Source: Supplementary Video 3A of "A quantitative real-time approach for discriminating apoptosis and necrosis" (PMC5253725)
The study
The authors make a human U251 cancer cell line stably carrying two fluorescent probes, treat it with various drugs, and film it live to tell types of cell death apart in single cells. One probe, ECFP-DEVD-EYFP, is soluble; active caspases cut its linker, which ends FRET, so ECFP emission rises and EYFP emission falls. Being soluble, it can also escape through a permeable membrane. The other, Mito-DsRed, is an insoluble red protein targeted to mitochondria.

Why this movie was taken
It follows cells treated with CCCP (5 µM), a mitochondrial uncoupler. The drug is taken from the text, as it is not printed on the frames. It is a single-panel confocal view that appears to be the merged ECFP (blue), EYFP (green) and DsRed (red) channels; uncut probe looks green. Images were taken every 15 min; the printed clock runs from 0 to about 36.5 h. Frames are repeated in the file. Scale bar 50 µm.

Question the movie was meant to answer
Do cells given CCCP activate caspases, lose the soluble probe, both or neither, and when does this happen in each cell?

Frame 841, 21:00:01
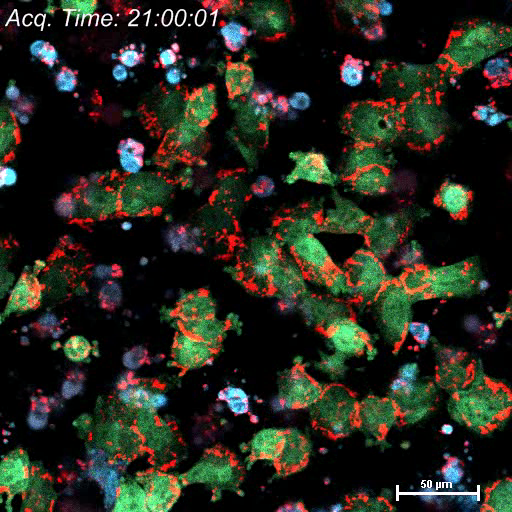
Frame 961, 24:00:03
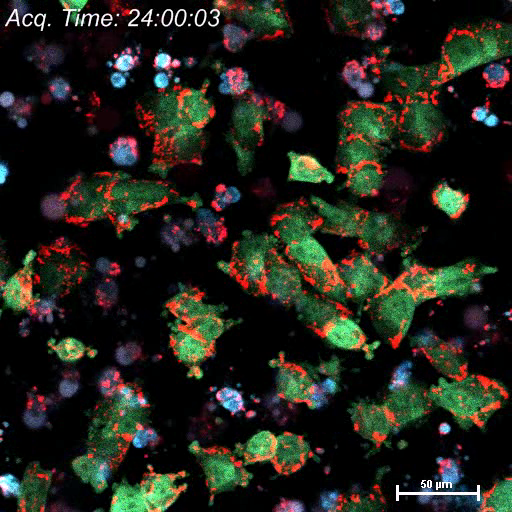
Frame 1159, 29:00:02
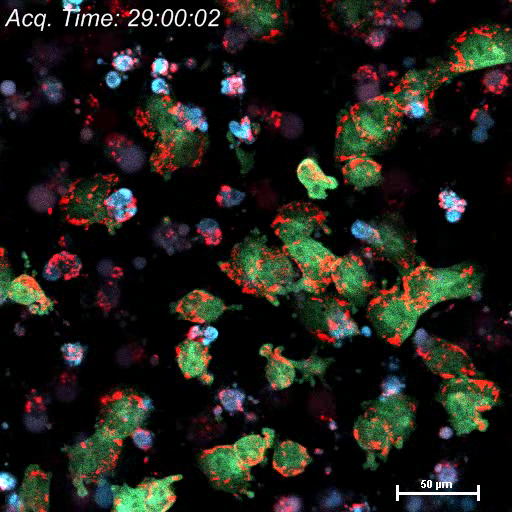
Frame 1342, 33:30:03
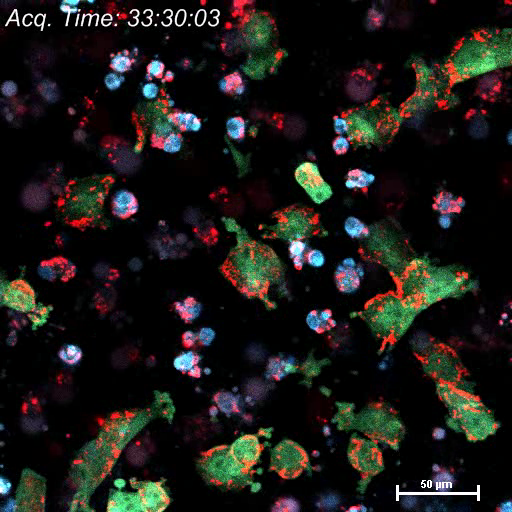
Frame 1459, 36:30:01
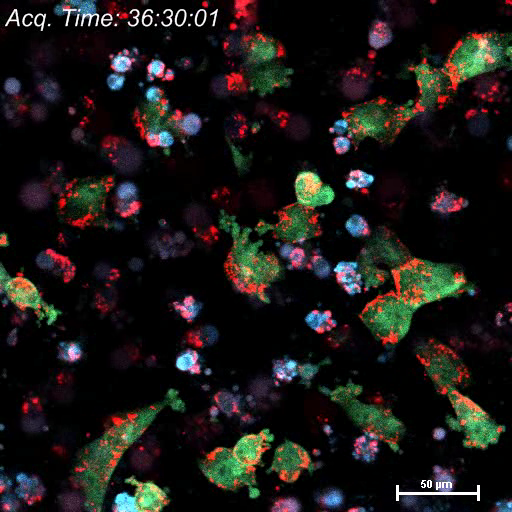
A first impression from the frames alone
A fragment without obvious mitochondria keeps intact probe for about ten hours beside its dead parent. Seen: after the parent converts near 26:30, the fragment stays EYFP-dominant and changes outline, while the parent stays ECFP-rich and then swells and empties near 35:00. Known: the intrinsic pathway needs cytochrome c from mitochondria to activate caspase-9. Inference: a piece pinched off before caspase activation, without mitochondria, may be unable to start the pathway, making it a natural test of whether mitochondria are locally required. It may also hold ATP and membrane integrity by glycolysis without a visible nucleus.

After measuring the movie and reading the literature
Cell scrap stays uncut beside a dead cell
One small scrap of cytoplasm with no visible mitochondria kept its death sensor uncut for the last ten hours of the film beside a cell that switched on its death enzymes and leaked, but another scrap without visible mitochondria did begin to be cut, so the film does not show that lacking mitochondria is what protects.

First, the test that counts against the idea. The first reader proposed that a scrap without mitochondria cannot start the death pathway. Of three red-free pieces followed, only the reported one shows no rise in ratio. A second in the same field (C) moves from B/G 0.60 to 0.84 between 35:30 and 36:30, while the green cell beside it does not change. A bleb in the valinomycin movie drifts to 1.18 before vanishing. Each has an excuse: C may be linked to fragment B, which changes in the same step, and the bleb may be bleaching. The tests that would decide, z-stacks, photobleaching and a nuclear stain, cannot be run on these files.

What is seen is sound. The scrap's neighbour is green at 26:00 and wholly ECFP-rich at 26:30. At 20 of 20 later time points to 36:00 the scrap stays at B/G 0.49-0.61 without losing EYFP, while the neighbour starts near 1.3 and empties at about 35 h. The authors' ratio movie of the same recording agrees. No red-dominant pixel appears in the scrap at those 20 points, and the same test finds red in B; only one plane was imaged.

The origin story needs correcting. The scrap was a distinct bright band from about 17 h, some nine hours before the neighbour died, with a similar tailed shape just before the death. The neighbour may not be its parent; a strand points toward a cell that died at 15:30. Separation before caspase activation is the best inference, since a soluble probe in one continuous cytoplasm should convert together, but dim signal in the gap and two shared red spots before 26:30 leave a bridge possible.

Why it then stayed uncut is untested. About 64% of the uncut whole-cell area at 26:30 is still uncut at 36:30, so lasting ten hours needs no special cause. A red-containing body beside the same corpse also stayed mostly uncut. The one point in favour is red-containing B, which converted hours after its neighbour, but it touches that dead cell.

The paper shows the scrap in Figure 3a and the bleb in S1 without comment; Figures 4 and 5 and S2A/B add no spatial information. It is not a typical apoptotic footprint. What remains is one anecdote and a cheap experiment: cytoplasts with and without mitochondria in this sensor line.

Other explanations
1. Missing mitochondria keep A uncut (about 10%). Against, first: of 3 red-free pieces followed (A and C here, the bleb in 5A), only A shows no rise in ratio. Piece C (x 327, y 391) has 0 red pixels at all 13 time points from 30:00 to 36:00, yet goes from B/G 0.60 at 35:30 to 0.71 at 36:00 and 0.84 at 36:30 (ratio-image green 12, 38, 47), while the green cell next to it stays 0.50-0.52. The 5A bleb rises to 1.18, which bleaching could also explain. Also, a small red-containing body beside A's neighbour keeps B/G mostly 0.6-0.7, and 64% of the uncut large-object (whole-cell) area present at 26:30 remains at 36:30 (60,919 to 39,039 px; area, not tracked cells), so ten uncut hours are not unusual. For: red-containing fragment B, uncut when its neighbour converted at about 32:30, goes 0.56 to 0.94 between 35:30 and 36:30. Caveat both ways: B touches its dead neighbour, and B and C change in the same step with dim signal (37-88, background 0) between them, so C may be joined to B and not independent.
2. Process of a separate living cell with its body out of plane (about 15%). For: distinct long before the death. Against: isolated on black at 27-36 h in this plane.
3. Remnant of a different cell, such as the one dying at 15:30 toward which a strand points (about 30%; compatible with the best explanation).
4. Apoptotic footprint laid down at retraction (under 10%). Against: A predates retraction and is uncut, whereas footprints are caspase-dependent.
5. Display or bleed-through artefact (under 5%): the ratio movie agrees.

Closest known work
Nearest: PMC4883394 (opened). Same: ECFP/EYFP caspase sensors and spatial spread; soluble ones respond globally, anchored ones show soma/protrusion differences. Differs: protrusions still belong to the dying cell. What is left as new: one separated, red-free piece staying uncut for ten hours beside a converted cell under CCCP, an anecdote.
PMC12528690 (opened): apoptotic cells leave mitochondria-poor, nucleus-free footprints. Differs: these form by caspase-cleaved ROCK1 at retraction; A is older and uncut.
PMC2409918 (opened): lymphoma cells shed large anucleate fragments. Differs: antibody-induced, no caspase readout in the passages read.
PMC3121597 and PMC12341899 (abstract openings only): local caspase activity in neurites; migration of enucleated cells.
Apoptosis of enucleated cytoplasts that keep mitochondria is recalled, and searches did not return it.

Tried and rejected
A census of small green objects at 24:30, 30 h and 36 h found 3-5 per frame, too few for statistics. My first report used A against B as favouring the mitochondrial idea; following red-free piece C removed most of that support. The automatic tracker jumped from C to the adjoining cell at 36:30, so that value was replaced by a fixed region. B before about 29 h merges with its neighbour and was not used. A's origin before 14 h is ambiguous because cells overlap. Red bleed-through and detector sensitivity were tested.

